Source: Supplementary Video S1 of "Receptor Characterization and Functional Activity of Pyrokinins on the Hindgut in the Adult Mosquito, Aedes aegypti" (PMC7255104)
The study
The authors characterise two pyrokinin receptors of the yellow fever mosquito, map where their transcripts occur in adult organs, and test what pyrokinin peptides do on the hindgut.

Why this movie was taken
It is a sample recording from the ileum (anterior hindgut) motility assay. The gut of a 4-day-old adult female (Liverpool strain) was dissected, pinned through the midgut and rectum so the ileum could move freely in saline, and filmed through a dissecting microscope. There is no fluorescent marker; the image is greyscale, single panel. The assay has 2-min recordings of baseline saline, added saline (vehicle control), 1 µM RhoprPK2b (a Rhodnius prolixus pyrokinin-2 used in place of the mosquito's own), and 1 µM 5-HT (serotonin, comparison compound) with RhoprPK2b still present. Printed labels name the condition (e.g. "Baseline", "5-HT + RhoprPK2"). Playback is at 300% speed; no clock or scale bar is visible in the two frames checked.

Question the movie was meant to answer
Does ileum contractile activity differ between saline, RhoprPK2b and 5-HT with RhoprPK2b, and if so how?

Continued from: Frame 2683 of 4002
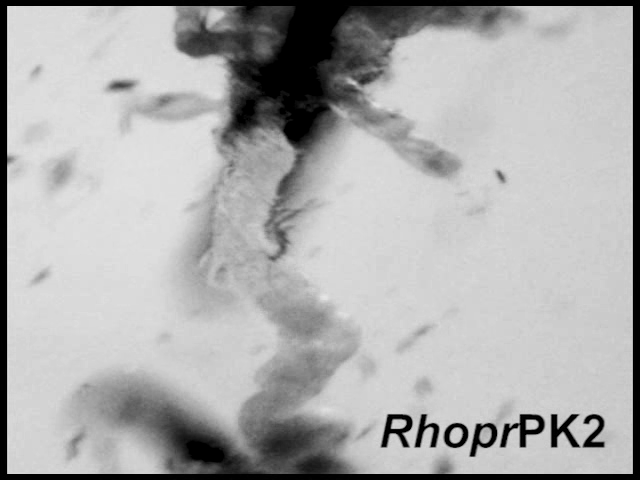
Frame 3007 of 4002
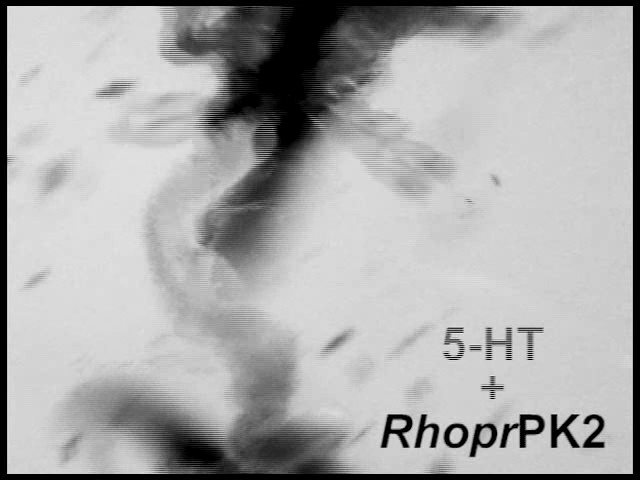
The ileum completes another relax, rest and contract cycle in RhoprPK2b, so the peptide leaves its spontaneous rhythm running to the end of that recording. After the release, it bows outward further than in either earlier peptide rest, with its upper attachment almost still, as relaxed muscle and a creeping wall would allow. The lower ileum then kinks first and the whole tube shortens strongly: the attachment descends, a collar forms at the top, the strand rolls onto the face and the lower ileum pleats. Within about six real seconds, if the four recordings are equally long, it re-extends into the bow.

This contraction starts about 28 seconds after the previous one, sooner than the last 39-second gap and within the 17–35-second saline range. Three new contractions began in the peptide, against five in saline and about ten in baseline. The count keeps falling, but it fell most before the peptide, so at most a weak peptide effect can be read from it.

Serotonin is now being introduced, but the doubled, striped image blends two recordings, so neither fast motion nor a serotonin response can be read from it.

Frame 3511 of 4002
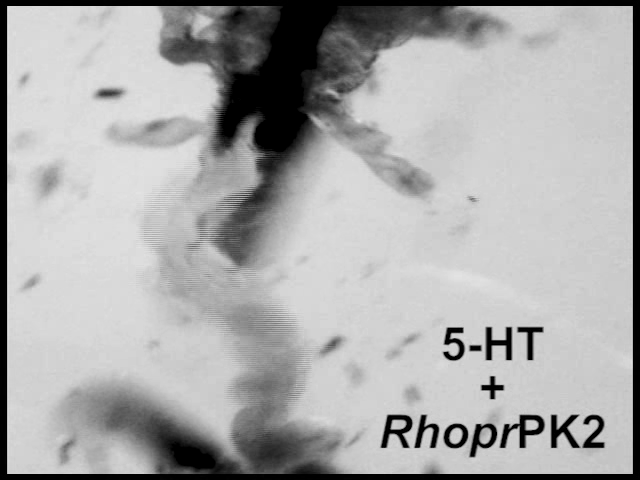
With serotonin added while RhoprPK2b is still present, the ileum moves almost without pause, probably because its muscle is more excitable. Over this minute of real time, if the four recordings are equally long, it never holds still for as long as two seconds, whereas in the peptide alone it rested for up to nearly thirty. It sweeps between an outward bow and an upright, shortened shape at least about 14–17 times a minute, against one to three full contractions a minute in saline or peptide. This is a lower limit, since movements may be quicker than the frames examined can follow.

Sharp folds at the top, crumpling of the strand and throws of the whole tube alternate. The side tubes of the upper mass are nearly still, although the dark tissue joined directly to the ileum swings with it, so ileal muscle, rather than a pull from gut beyond, probably causes most of the movement. Rounded folds near the lower end keep reforming, perhaps from raised muscle tone or just kinking.

A putative serotonin receptor has been located in circular and longitudinal gut muscle, including the ileum, of larval Aedes [PMC4726579], so a direct action is plausible. The response also shows that neither peptide nor time has exhausted the muscle. Fluid exchange could contribute, and propulsion remains unshown.

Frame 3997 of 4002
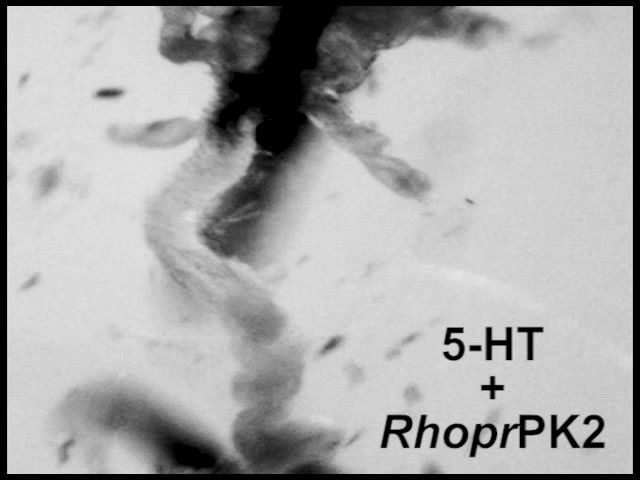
The ileum stays almost continuously active to the end of the serotonin recording, so the response does not fade within two real minutes, if the four recordings are equally long. It still sweeps between bowed and upright shapes at least about 17–19 times a minute, slightly more than in the first minute if anything, and never settles into the long, slow bowing seen with RhoprPK2b alone. Its top folds sharply, the middle stands upright and broad, then bows outward. The strand crumples and smooths in step, while the side tubes of the upper mass hardly shift, which again points to ileal muscle, probably longitudinal.

Now and then the whole tube is thrown to one side and the lower ileum straightens into a slanted tube, then regains stacked, rounded folds. Lasting serotonin tone should have held those folds, so repeated contraction and release fits better. Circular muscle may make the narrowings between them, but kinking is possible, and propulsion remains unshown.

In this gut, activity slowed from baseline through saline to RhoprPK2b, and serotonin raised it far above all three. Without serotonin alone, reversal of peptide inhibition cannot be told from independent excitation.

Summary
The ileum is a cuticle-lined tube wrapped in visceral muscle. In life it mixes urine and midgut waste and moves them toward the rectum. Times assume four equal 2-min recordings.

In baseline (0–2 min), the ileum contracts spontaneously about ten times, shortening, kinking and returning toward rest, with rests of at most about 10 s. Some movement is probably passive, transmitted by gut at the upper attachment. In saline (2–4 min), five full contractions start 17–35 s apart, with rests of up to 16 s. Most begin in the upper ileum and pass down, but the one at about 2 min 40 s begins in the lower and middle ileum. The drive is probably myogenic, or from nerve endings left on the gut.

In RhoprPK2b (4–6 min), the ileum bows slowly outward and rests for up to nearly 30 s, yet strong contractions start near 4 min 37 s, 5 min 16 s and 5 min 44 s. With serotonin added (6–8 min), it moves almost without pause, sweeping between bowed and upright shapes at least 14–19 times a minute. Shortening passes along the tube as folds, but no ring constriction or transport of contents was established.

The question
The movie answers largely, for one gut. Serotonin with RhoprPK2b clearly raises activity above baseline, saline and peptide (frames 3018–3998): the ileum is never still for two seconds. RhoprPK2b does not abolish strong contractions (2311, 2633, 2864), but they are fewest here: three new ones in 2 min, 28–39 s apart, against five in saline and about ten in baseline. One brief partial movement (2584–2598) shows that small ones are not abolished either.

This agrees in direction with the authors' caption, which reports a lower contraction frequency in RhoprPK2b and a rise above baseline with serotonin. However, the largest fall comes between baseline and saline, before any peptide, so the vehicle, handling or time had already slowed this gut. With a fixed order, no serotonin alone and no peptide washout, a weak peptide effect cannot be separated from that drift, nor reversal from independent excitation. Counts from replicate guts, with a time-matched saline control, are needed.

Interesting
First, shortening can pass along the ileum in either direction within about one to three seconds. Four of five saline contractions begin above (1044–1107, 1471–1541, 1674–1744, 1898–1933); the one at 1331–1345 and all three that begin in the peptide start below. Several pacemaker sites could favour mixing over one-way propulsion. I am fairly sure of the order, less of its cause, because the attached gut can pull and the posture changed between recordings. Calcium imaging of ileum clamped at both ends would locate the starts.

Second, the resting ileum bows outward further at each successive peptide rest (before 2311, 2633 and 2864). This may show falling resting tone, separate from control of strong contractions. Confidence is low, since slow bowing also occurs in saline (1751–1891) and passive creep or fatigue would look similar. Force recordings with peptide, washout, scrambled peptide and receptor knockdown would test it.

Third, a cut tube beside the upper mass shifts by up to about a quarter of the ileum's width in baseline and saline, less in peptide and only about a twentieth in serotonin, although the tissue joined directly to the ileum still swings. Serotonin may favour rapid, local contractions that pull less on neighbouring gut. Confidence is low to moderate, because the preparation may also have settled. Tracking wall points at full frame rate, with serotonin alone and with inert dye inside the gut, would test coordination and mixing.

